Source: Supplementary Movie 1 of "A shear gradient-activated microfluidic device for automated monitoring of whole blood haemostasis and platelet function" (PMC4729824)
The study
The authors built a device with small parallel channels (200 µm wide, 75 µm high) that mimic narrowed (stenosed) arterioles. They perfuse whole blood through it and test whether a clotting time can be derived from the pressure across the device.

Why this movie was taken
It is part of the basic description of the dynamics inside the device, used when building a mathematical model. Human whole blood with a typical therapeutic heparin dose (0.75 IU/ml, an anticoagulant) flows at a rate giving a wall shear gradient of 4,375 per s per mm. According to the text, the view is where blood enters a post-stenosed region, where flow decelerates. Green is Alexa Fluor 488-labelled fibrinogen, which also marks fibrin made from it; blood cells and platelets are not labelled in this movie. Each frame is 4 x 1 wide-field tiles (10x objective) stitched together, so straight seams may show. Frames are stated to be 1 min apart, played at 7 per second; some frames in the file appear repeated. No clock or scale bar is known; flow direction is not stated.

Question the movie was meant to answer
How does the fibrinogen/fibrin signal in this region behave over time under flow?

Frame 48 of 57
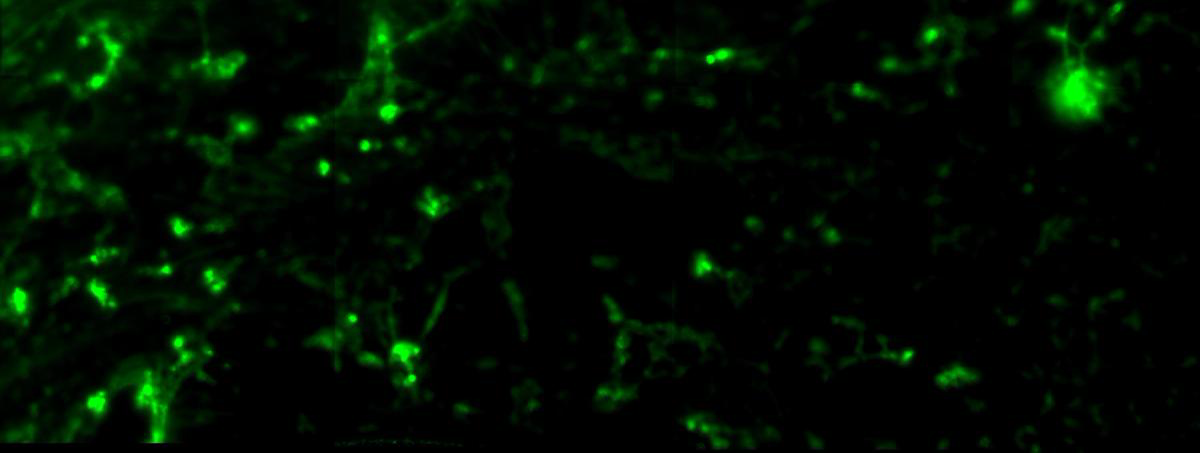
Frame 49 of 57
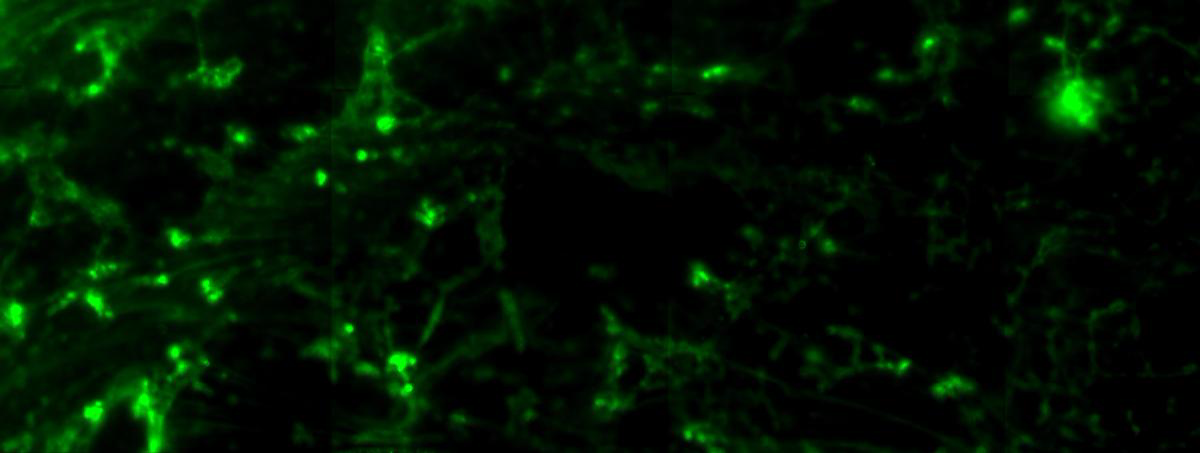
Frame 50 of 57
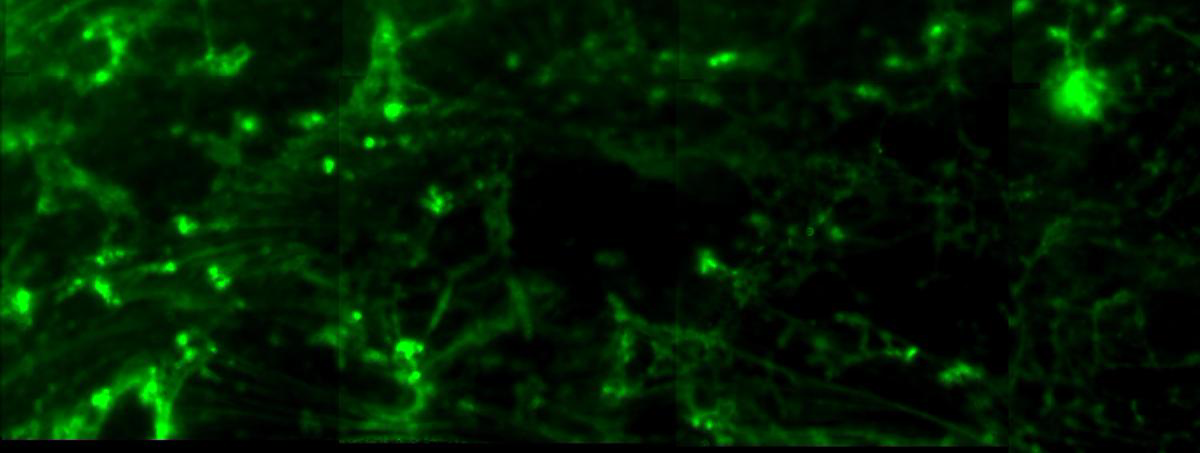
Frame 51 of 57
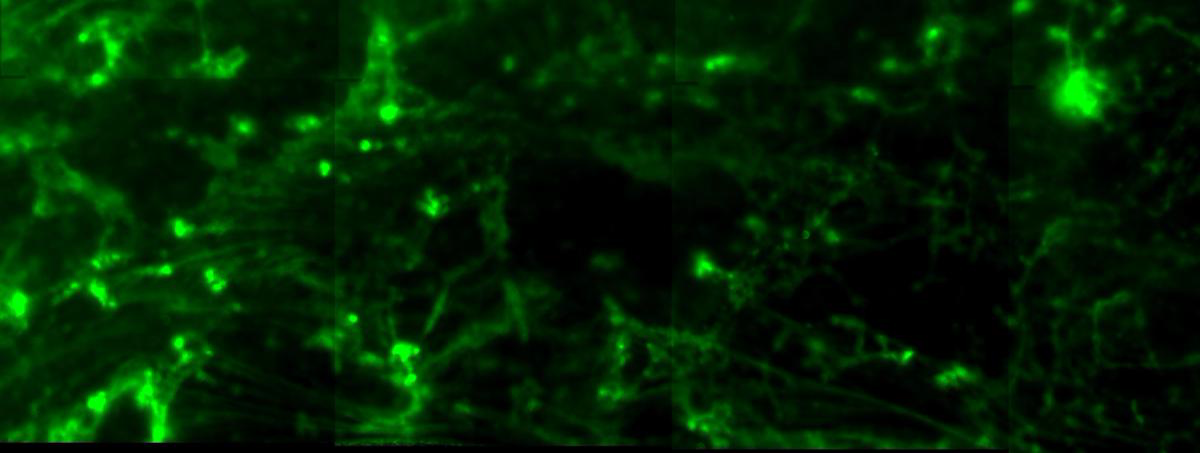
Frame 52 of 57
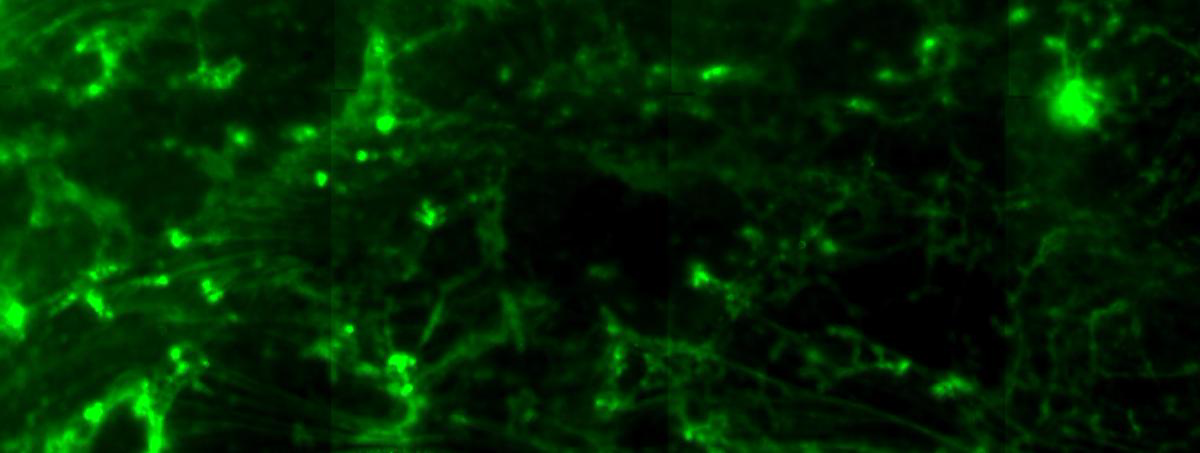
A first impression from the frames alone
Near-synchronous field-wide fibrin burst suggests a sudden loss of flow in this channel rather than a spreading thrombin front. Frames 48 to 50 show fine mesh, long fibres and haze appearing at both ends of the field within one or two frames, including in the sparse end where few aggregates exist. No front is seen travelling from the dense end, although the dense end gains most. Established knowledge: washout strongly limits thrombin, and flow in parallel channels can divert away from one that is clogging. Inference: this channel may have become partly occluded, or occluded outside the view, so washout fell everywhere at once and thrombin crossed threshold over the whole field. The notes attribute the burst mainly to thrombin amplification on platelets. A hydraulic trigger would link the image directly to the device's pressure readout and would be a different mechanism. Aligned bands at the crowded end argue for some remaining flow.

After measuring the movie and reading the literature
Late fibrin surge begins as some clots shift
Late in the movie, fibrin brightens across most of the view within two to three frames, starting in the same step in which 34 of 80 tracked clots shift slightly, but whether blood flow fell at that moment was not and cannot be measured here.

The flow-loss idea needs a velocity measurement through frames 47-50, and none can be made here: cells are unlabelled, frames are about a minute apart, and no matching pressure trace is shown. Strict simultaneity also failed when tested.

What is seen is a real fibrin burst. Scattered aggregates build slowly; then mean signal almost triples between frames 48 and 52, after which the file only repeats frame 52. All 12 column strips accelerate at 48-50, and pixels never clipped accelerate too, so the display floor is not the whole story. The dense left end leads by about 0.4 frame at half rise and 0.8 frame at quarter rise, and places near aggregates rise earlier. Some sharply bounded patches stay dark. Near synchrony is weak evidence either way: a diffusing front would be slow, but material carried by flow would cross the view well within a frame (inference).

I then looked for a mechanical sign. At 48-49, 34 of 80 tracked aggregates shift by more than a pixel relative to neighbours, against 6-18 in the six steps before and 1-5 in the three after. High-pass matching, which ignores haze, agrees: 1-2% of lower-field aggregates move in the three steps before, 26% at 48-49, and 0-2% after. This supports a one-step rearrangement as the burst begins. It does not show a new freeze, because the lower field was already still. Shifts of similar size at 40-43 brought only a slower rise, and directions at 48-49 show no common recoil. A flow change, a forming gel pulling loose clots, or an undocumented gap of a few minutes could each contribute.

Fibre order is mixed. It rises at the dense end through the burst (0.29 to 0.43), arguing for persisting flow or tension, and stays low at the sparse end.

The source paper already plots the burst: Fig. 2a shows this field and Fig. 2b a steep rise at 50-60 minutes in three donors. It treats clot growth as the cause of rising resistance. Its pressure clotting times suggest about 23 minutes at this dose and gradient (by eye), so resistance may have risen long before the burst. No side walls are visible, so "this channel" may be the shared expansion (inference).

Verdict: the burst is confirmed and already published. Its trigger is untested; threshold clotting on a seeded surface (about 50%) is somewhat better supported than flow loss (about 30%). Only the coincident shift, in one movie, is left as new.

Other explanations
1) Loss or diversion of flow triggers the burst (the reader's idea), about 30%. For: abrupt onset, near synchrony, rearrangement at 48-49 (34 of 80), weakly aligned mesh at the right end (order parameter 0.09-0.18 in frames 49-52). Against: fibre order at the dense end rises 0.29 to 0.43 from frame 48 to 52, and tile 2 goes 0.32, 0.23, 0.42, 0.40, 0.40, suggesting flow or tension persisted; tile 1 stays low (0.01 to 0.18). Rearrangements of similar size at 40-43 brought only a slower rise; the lower field was already still at 45-48. The displacements share no recoil direction (mean 0.26, 0.37 px). The device is perfused by syringe pump, which fixes total but not local flow. No side walls are visible, so this may be the shared expansion rather than one channel (inference). Synchrony does not discriminate, since anything carried by flow crosses the view well within one frame (inference).
2) Thrombin, fibrin or an embolus arriving from upstream, about 10%. For: left leads slightly; clots shift. Against: flow direction unknown, no arriving object identified.
3) Time gap, gain change or display artefact, about 10%. For: clock and exposures undocumented; a gap at 48-49 would enlarge both brightening and displacement. Against: the larger brightening at 49-50 comes with almost no movement (2 of 80), dark patches stay dark, new fibres appear, and by eye Fig. 2a 50- and 60-min panels match frames about 42-48 and 50-52. A gap of a few minutes is not excluded.

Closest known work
Nearest: PMC4729824 (opened; source), same movie and the late sigmoid; it does not analyse spatial timing, movement or a flow trigger. Opened in passages: PMC13082137 (simulation preprint: shear washout limits fibrin outside a platelet plug, yet no-flow also lowers fibrin supply, so stopping flow need not speed gelation); PMC8450046 (low-shear zones of a test device occlude by fibrin-rich coagulation, delayed by heparin; no time-resolved field imaging in the passages read); PMC6695209 (thrombin and fibrin under flow, mentions wave propagation in stagnant plasma); PMC7113244 (sister device, three-stage pressure rise). Search abstract only: PMC7596481 (clot growth and shrinkage after flow arrest). Not available: PMC4519838, PMC3418805. Left as new: only the 48-49 shift of 34 of 80 aggregates in the step where the burst starts, in one movie.

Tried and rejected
Tests the flow claim needs but that could not be run: velocity in this region through frames 47-50, alignment with pressure, neighbouring channels, deliberate flow stop. Display clipping as sole cause: rejected with unclipped pixels. My earlier idea that all clots freeze after the burst: narrowed, since the lower field was already still at 45-48. Difference images and the first orientation analysis were contaminated by tile misregistration and replaced by masked raw frames. Whole-field shifts of up to about 14 px are stage/stitch jitter. Frame-to-frame correlation (0.92-0.99 from frame 30) was uninformative about flow. Literature searches found no report of this exact event, which in an open-access subset is weak evidence.

